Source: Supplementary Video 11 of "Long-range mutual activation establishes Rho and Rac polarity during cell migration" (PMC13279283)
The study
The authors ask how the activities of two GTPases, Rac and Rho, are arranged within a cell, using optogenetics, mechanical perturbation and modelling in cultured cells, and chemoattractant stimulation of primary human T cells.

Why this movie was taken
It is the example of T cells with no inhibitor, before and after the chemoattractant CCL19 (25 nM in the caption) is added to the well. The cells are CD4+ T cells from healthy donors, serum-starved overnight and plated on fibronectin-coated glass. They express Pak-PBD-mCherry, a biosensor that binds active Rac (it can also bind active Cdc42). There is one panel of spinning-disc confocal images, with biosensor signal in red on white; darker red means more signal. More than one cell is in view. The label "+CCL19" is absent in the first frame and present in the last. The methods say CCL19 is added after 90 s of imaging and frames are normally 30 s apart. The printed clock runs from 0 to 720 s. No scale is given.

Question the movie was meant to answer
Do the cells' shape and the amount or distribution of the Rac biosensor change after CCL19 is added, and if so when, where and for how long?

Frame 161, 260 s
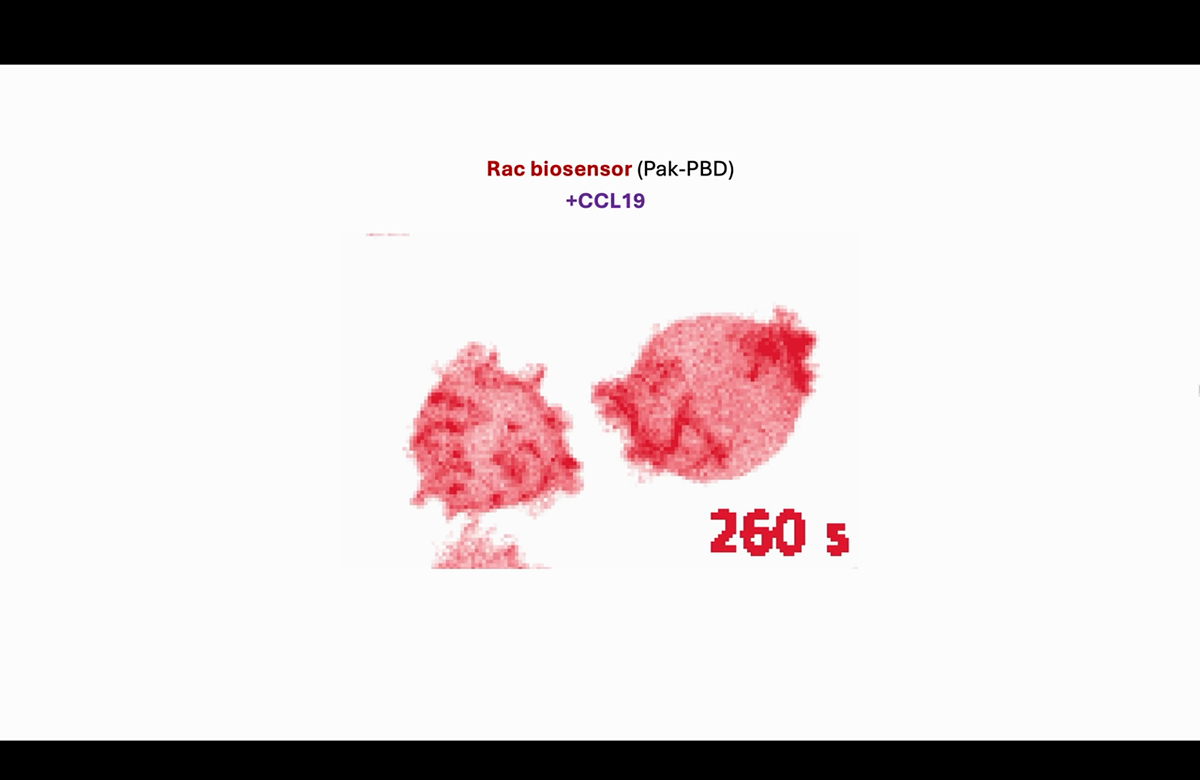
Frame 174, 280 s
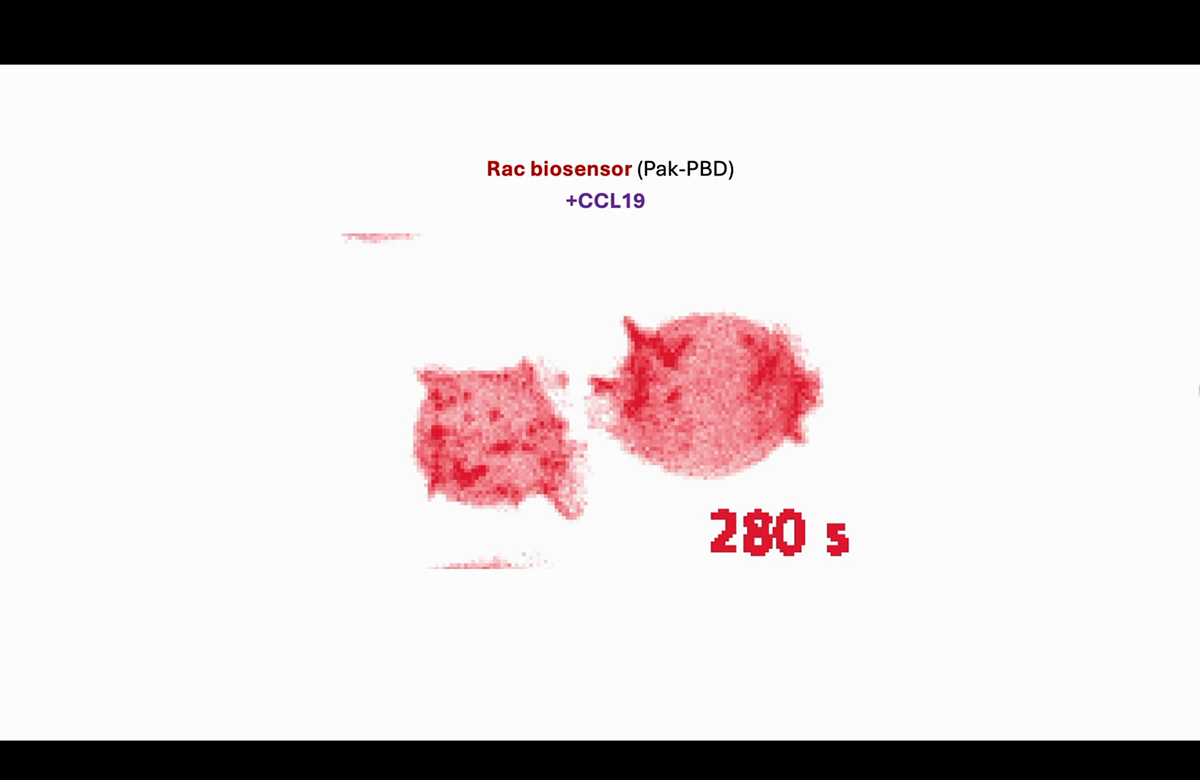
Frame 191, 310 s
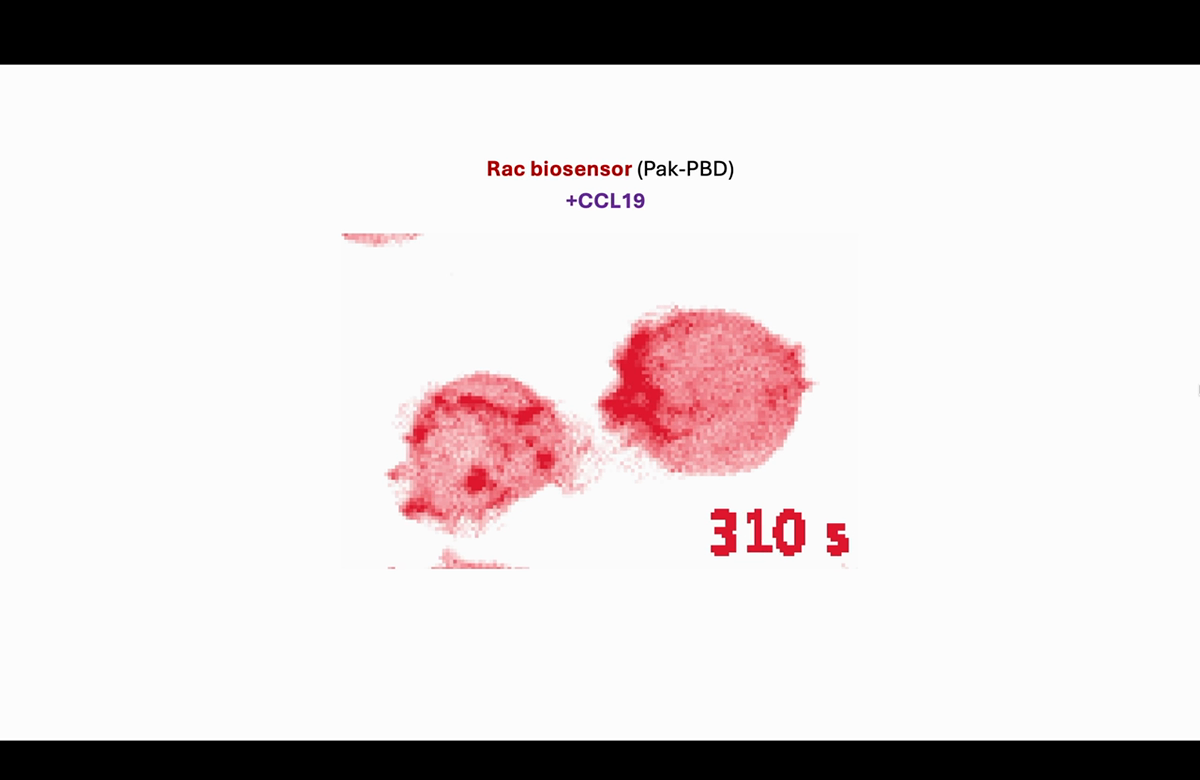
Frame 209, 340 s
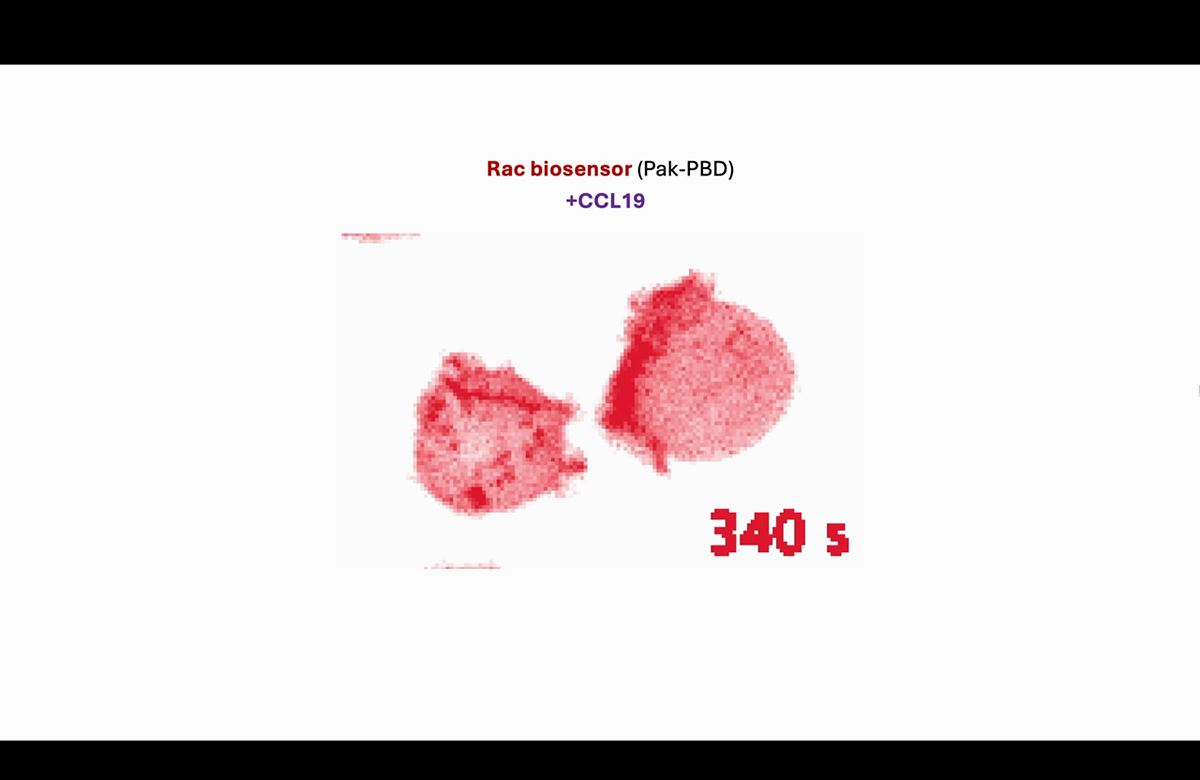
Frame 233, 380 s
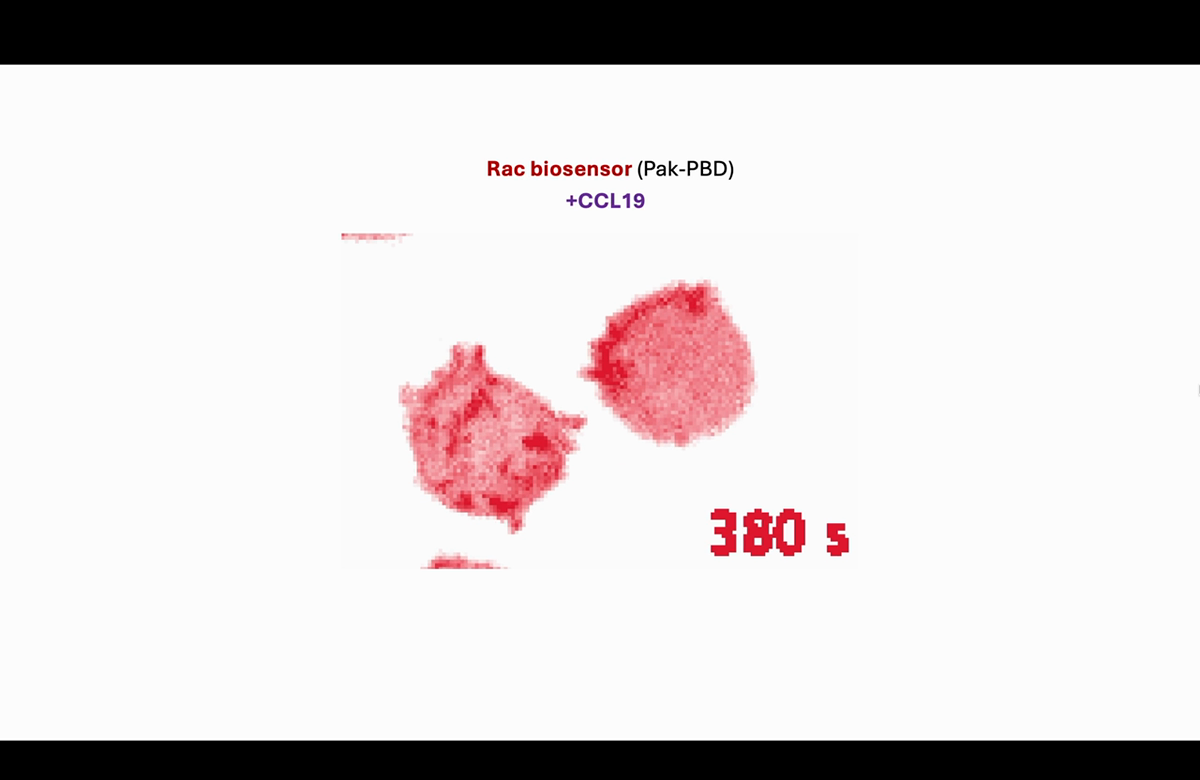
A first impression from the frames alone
The sensor band often sits behind the advancing veil rather than at its tip. Seen: a pale sheet or lobe lies ahead of a dense Pak-PBD band or wedge near 250 s, at 400 s, weakly at 440 s and clearly at 670 s, where the band crosses the neck of the new lobe. The 400 s veil is then filled at near body-level signal by 420 s, and the 670 s lobe fills with dense folds by 690 s. Expected: a Rac-driven lamellipodium should be enriched at or near its leading edge. Established: when a bleb forms, the old cortex can remain at its base for a time. Inference: some of these fronts may be pressure-driven detachments that leave the former Rac/actin front as a scar, later re-invaded by cytoplasm and a new cortex, so Rac-driven and bleb-driven advance would alternate at one site. The sparse signal in the veil at 400 s argues against a freely filled bleb, so a thin lamella with a thick or folded base remains a strong alternative.

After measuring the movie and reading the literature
Rac signal sometimes lags a T cell's edge
In one crawling T cell the Rac marker sometimes sits a little behind the outer edge; of four moments cited, only one is clearly a pale sheet moving into new ground, and the movie cannot tell whether pressure or ordinary thin sheets pushed it out.

The cause cannot be decided here: separating a bleb from a thin sheet needs membrane, volume and actin signals in 3D, and this movie has one sensor, sampled every 10 s. Everything below concerns one T cell.

When a T cell crawls, active Rac is expected near the advancing margin. The first reader saw the sensor behind a pale veil and proposed that the membrane may have detached from its cortex, leaving the old front as a scar.

Of four named events, one is a pale sheet on new ground. At 400 s the veil is 91% newly gained and at 0.4 of body signal. Under its left part the band hardly moved from 390 to 400 s, as the reader's idea predicts; under its palest part there is no band, and by 410 s dense signal lies further out. The panel's top edge cuts off the tip. A second event, at 650-670 s, is an advance past a nearly still band, but its lobe is at body level, not pale, and later fills. The other two are not new ground: at 250 s the lower-left margin is 7% new and mostly gone 10 s later, and at 440 s none is new. A patch at 240 s at the upper right was about half new.

Across the movie, 5 of 15 pale patches were mostly new ground. Of 29 newly gained patches before 470 s, 8 contained strong sensor and 3 were weak with a strong base. Wide pale runs occupy about 5-8% of strong directions after CCL19, and none before; this count includes all directions and face folds.

One HL-60 bleb in Video 6 is filled and brightest on its rim, unlike the 400 s veil, but it has a weaker inner hump that may be base signal. Cell type and stimulus differ.

A persistent pale zone without a band also appears on the cell's far side after 610 s. I therefore favour thin sheets, folds and focus (about 0.65, inference): HL-60 fronts are known to be thin sheets and rosettes that 2D images render poorly. Two events with near-still bands keep the bleb reading open (about 0.18), and low Rac during fast protrusion is already reported.

Fig. 8 and Extended Data Fig. 9 show similar fronts and plot only front intensity. I found no discussion of this offset in the passages read. The observation is partly confirmed, 'often' is too strong, and alternation between two modes is untested.

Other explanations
1. Bleb detachment leaving a Rac/actin scar: about 0.18 for at least one event. For: near-stationary band in 2 of 4 named events (left part of 400 s; 650-670 s), with later filling; a one-time-point pale lobe at 410 s on the lower side (gained 1.00, lost 0.96) could be a bleb, though it has no band. The paper counts blebbing among accepted T-cell responses. Against: the palest part of the 400 s veil lacks a band, and the one HL-60 bleb profiled in Video 6 (three nearby frames, one axis) is filled and brightest at its rim, 156-170 display units against roughly 45-97 in the body. That bleb also has an inner hump of about 92-113, which could be base signal and counts for this rival. Alternation of two modes at one site was not tested.

2. Truly low Rac during fastest protrusion, rising later: about 0.12. For: reported minimum of Rac1-GTP at peak protrusion speed. Against: an unnormalised sensor cannot separate this from thinness.

3. Display, crop, focus or noise: about 0.05. Clipped pixels are 1-6% of cell area at sampled times, but bands reach about 2.3x body, near the display ceiling, so peak position inside a band is blunted. The crop hides the 400-420 s tip.

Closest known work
Nearest: PMC8942371 (opened in passages). Rac1-GTP reaches a minimum at peak protrusion speed. Same: low Rac during fast advance. Differs: an activity readout taken 1-2 um inside the edge, and not a chemokine-stimulated T cell in the passages read. Left as new: an occasional Pak-PBD offset in one primary T cell, with unknown cause.

PMC5614560 (opened in passages): HL-60 fronts are thin sheets and rosettes, distinguished from blebs; similar lamellae on fixed Jurkat T cells. Differs: membrane and actin probes.

PMC7028084 (opened in passages): reduced Arp3 shifts primary T cells from lamellipodia to blebbing. No Rac sensor in passages read.

PMC5010735 (opened in passages): zebrafish progenitors use blebs and actin-rich protrusions, in proportions that differ between tumbles and runs.

PMC5800805 (opened in passages): Dictyostelium mixes pseudopods and blebs; actin fills behind blebs.

PMC8042924 (not opened; abstract): Rac1 activation generates lamellar ruffles.

PMC13279283 (source, opened): Rac enrichment in HL-60 blebs.

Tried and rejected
1. Treating every pale margin as an advance: rejected for 250 s (lower left) and 440 s by outline overlays and gained/lost counts.
2. A scar across the whole 400 s base: rejected by column measurement; the left part remains possible.
3. Clipping as the sole cause: too few clipped pixels, though it blunts band peaks.
4. Using pooled ray distances as proof of a front lag: withdrawn, since rays include all directions and face folds.
5. Mask separation after about 480 s has straight cuts and clock clipping, so late ray values are weaker; the 670 s lobe was measured in a fixed box.
6. Not run: the same gained-area test on the small T cell or on Video 6; Video 1 was viewed only as stills.

